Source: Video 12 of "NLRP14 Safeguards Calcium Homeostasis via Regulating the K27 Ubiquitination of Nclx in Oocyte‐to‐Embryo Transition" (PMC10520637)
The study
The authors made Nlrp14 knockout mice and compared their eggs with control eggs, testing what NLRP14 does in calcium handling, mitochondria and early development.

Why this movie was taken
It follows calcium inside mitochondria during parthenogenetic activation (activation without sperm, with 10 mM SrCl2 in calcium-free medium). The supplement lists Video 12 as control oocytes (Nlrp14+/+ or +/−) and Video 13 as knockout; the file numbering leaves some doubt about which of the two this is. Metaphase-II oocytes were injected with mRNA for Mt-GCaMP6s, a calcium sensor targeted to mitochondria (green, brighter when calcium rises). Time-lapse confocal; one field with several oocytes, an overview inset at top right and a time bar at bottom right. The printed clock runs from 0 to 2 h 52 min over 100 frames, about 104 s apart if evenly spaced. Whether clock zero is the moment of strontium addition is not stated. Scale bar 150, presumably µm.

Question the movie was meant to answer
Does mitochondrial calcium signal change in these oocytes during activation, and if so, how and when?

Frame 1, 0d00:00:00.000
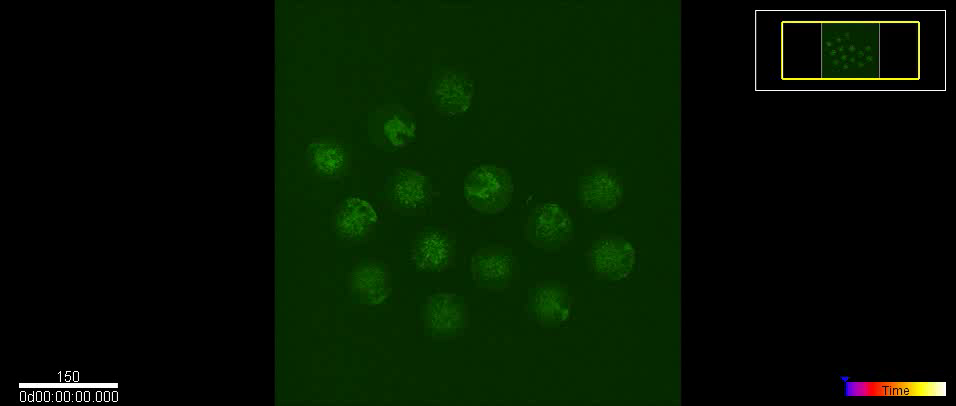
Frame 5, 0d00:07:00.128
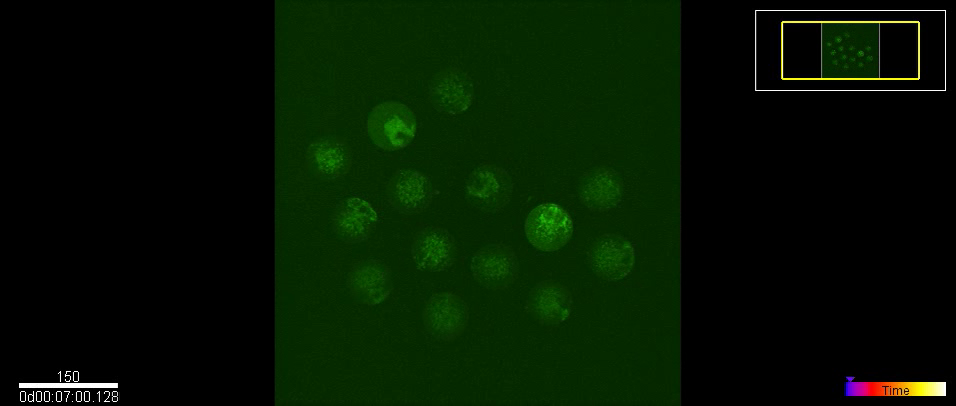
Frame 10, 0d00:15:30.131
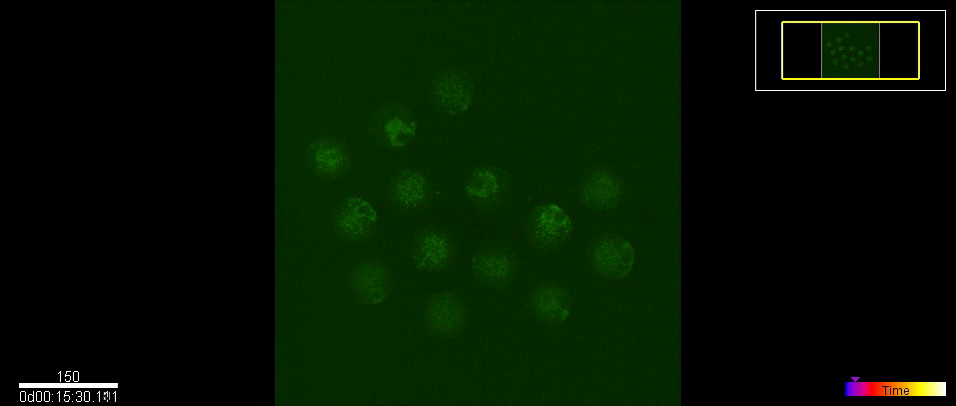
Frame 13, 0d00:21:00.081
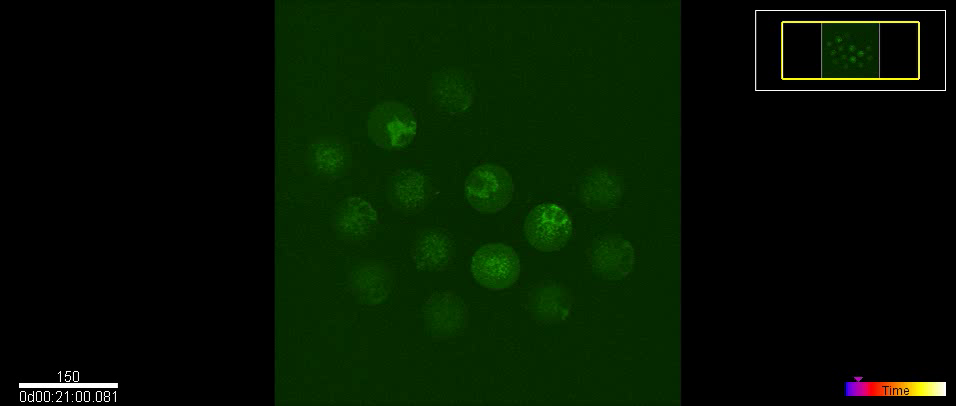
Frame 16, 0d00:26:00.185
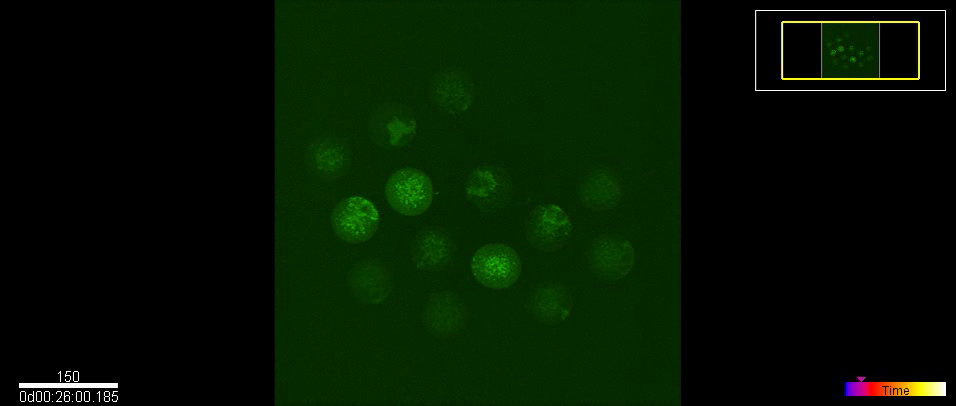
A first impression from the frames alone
Resting mitochondrial sensor signal falls for half an hour and then climbs again. Seen: eggs that have not fired lose about half their signal by about 31.5 min. Resting signal then rises in most eggs, and the far-left egg, with few noted pulses, ends about as bright as it began. Granules stay equally distinct during the fall, so bleaching or defocus alone does not explain the U shape. Inference: early mitochondrial unloading in calcium-free medium, a matrix pH shift or warming could cause the fall; strontium loading or continued sensor translation from injected mRNA could cause the rise. The earlier summary notes a similar course in the companion movie, which favours a shared procedure or physiology over genotype.

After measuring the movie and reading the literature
Resting egg signal dips, then slowly recovers
Between calcium pulses, a mitochondrial calcium sensor in mouse eggs dims by up to nearly half over the first half hour and then brightens again in most eggs, in both the control and the knockout movie, but these recordings cannot show whether calcium, acidity, focus or the amount of sensor is changing.

The tests that would name a cause cannot be run on these files: there is no calcium-blind or pH sensor, no egg without strontium, no translation block and no focus reference. What follows is a measured time course with an unproven cause.

Mouse eggs carrying a mitochondrial calcium sensor show sharp pulses during strontium activation. Between pulses the level follows a slow U. All 11 eggs not yet firing fall, to 0.66-0.80 by frames 10-13; the six still unfired reach 0.54 at 31 min, with a spread of 0.013, while background is steady. These six all turn up before their first pulse. By 136-151 min, 12 of 14 eggs stand more than 10% above their trough, but only 7 of 14 are back at their start.

Several measurements narrow the first reading. Granules do not stay equally distinct: contrast over mean drops in six of six eggs, so focus remains open. Pulse peaks dip and recover in 5 of 10 eggs, not in the other five, so a change in sensor amount or gain explains some eggs only. The three eggs already pulsing fall least, but they also have clumped mitochondria, and that comparison was made after seeing the data. Brighter unfired eggs fall more (rho -0.67), which I cannot explain; position has no effect.

The companion knockout movie repeats the course in 13 of 13 eggs, pointing to shared procedure or physiology over genotype. Cytosolic dye in Video 3 starts by rising, as do most cytosolic traces in Figures 4G and 6D.

I put matrix calcium or pH at 0.4 for the fall and stage settling at 0.4; for the rise, sensor accumulation or redistribution at 0.45. A relative of this sensor, GCaMP6m, is strongly pH-dependent.

The source paper does not report the U. Figure 7C plots climbing baselines with downward control pulses. Read by eye, both control traces match upward pulses of eggs 10 and 6 here within 0.3 and 0.4 min. I infer these eggs were plotted with reversed sign, though inversion does not reproduce the late climb. Those two eggs are also the ones with least late rise.

The nearest paper opened, PMC7652752, uses the same probe and activation and describes synchronous pulses, not this baseline, in the passages read; its figures could not be viewed. What is left as new is the resting time course in two movies. The cheapest test is a pH-sensitive, calcium-blind matrix sensor in this medium, with and without strontium.

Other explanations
Focus or temperature settling (0.4 for the fall, level with the favoured reading). For: near-identical curves in unfired eggs; contrast falls in 6 of 6; common-mode wobbles in Video 13 (mean pair correlation 0.36; 0.14 here). Against: egg 7 does not fall in the same field; the fall does not depend on x or y position (p above 0.4). Debris does not decide: one speck here falls from 18.6 to about 6, the rest are near noise; Video 13 specks behave differently from one another. | Photobleaching then new synthesis (0.1-0.15). For: early peak heights drop in some eggs. Against: egg 7's resting level does not fall, and the turn is shared near 31 min. | Strontium loading or pulse tails as main cause of the rise (0.25-0.3). For: raised tails follow pulses. Against tails: 6 of 6 unfired eggs turn up before any pulse. Strontium loading itself is untested. | Genotype: not favoured, both movies show it. | Display or black-level drift: rejected, background steady and eggs in one frame behave differently.

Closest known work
Nearest: PMC7652752 (opened; its figures could not be viewed). Same: Mt-GCaMP6s with the Trmt10c signal, mouse eggs, strontium in calcium-free medium. It reports matrix pulses synchronous with cytosolic ones and some mitochondria holding high signal. Different: no slow fall and recovery of the resting level in the passages read; its plotted traces could contain one unseen by me. Left as new: only the time course of the resting signal, not a mechanism. PMC11554577 (opened): GCaMP6m pKa about 7.8, strongly pH-dependent; supports the pH rival, not in eggs. PMC7846092 (opened): cytosolic oscillations start immediately in strontium; no matrix baseline. PMC7429721 (opened): membrane potential shows two peaks then returns to basal; different readout. PMC7770107 (opened): Rhod-2 snapshots of matrix calcium in GV oocytes. PMC10754276 (abstract only): two-step ATP rise at fertilisation; a lead.

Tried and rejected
Background or display drift (rejected). First pulse as cause of the turn (rejected, 6 of 6 turn before it). Pure bleaching (rejected as sole cause). Field position as driver of the fall (no relation). Start brightness: related in unfired eggs here (rho -0.67, p 0.023) but not in Video 13 (rho 0.17, p 0.58). Debris as brightness standard (inconclusive). 'Granules equally distinct' (rejected, 6 of 6). Full return to start as a general rule (rejected, 7 of 14 before the late pulses). Peaks following the U as a general rule (rejected, 5 of 10). Figure 7C as a report of the late rise (rejected). A folder other8 seen on disk was not opened or used.

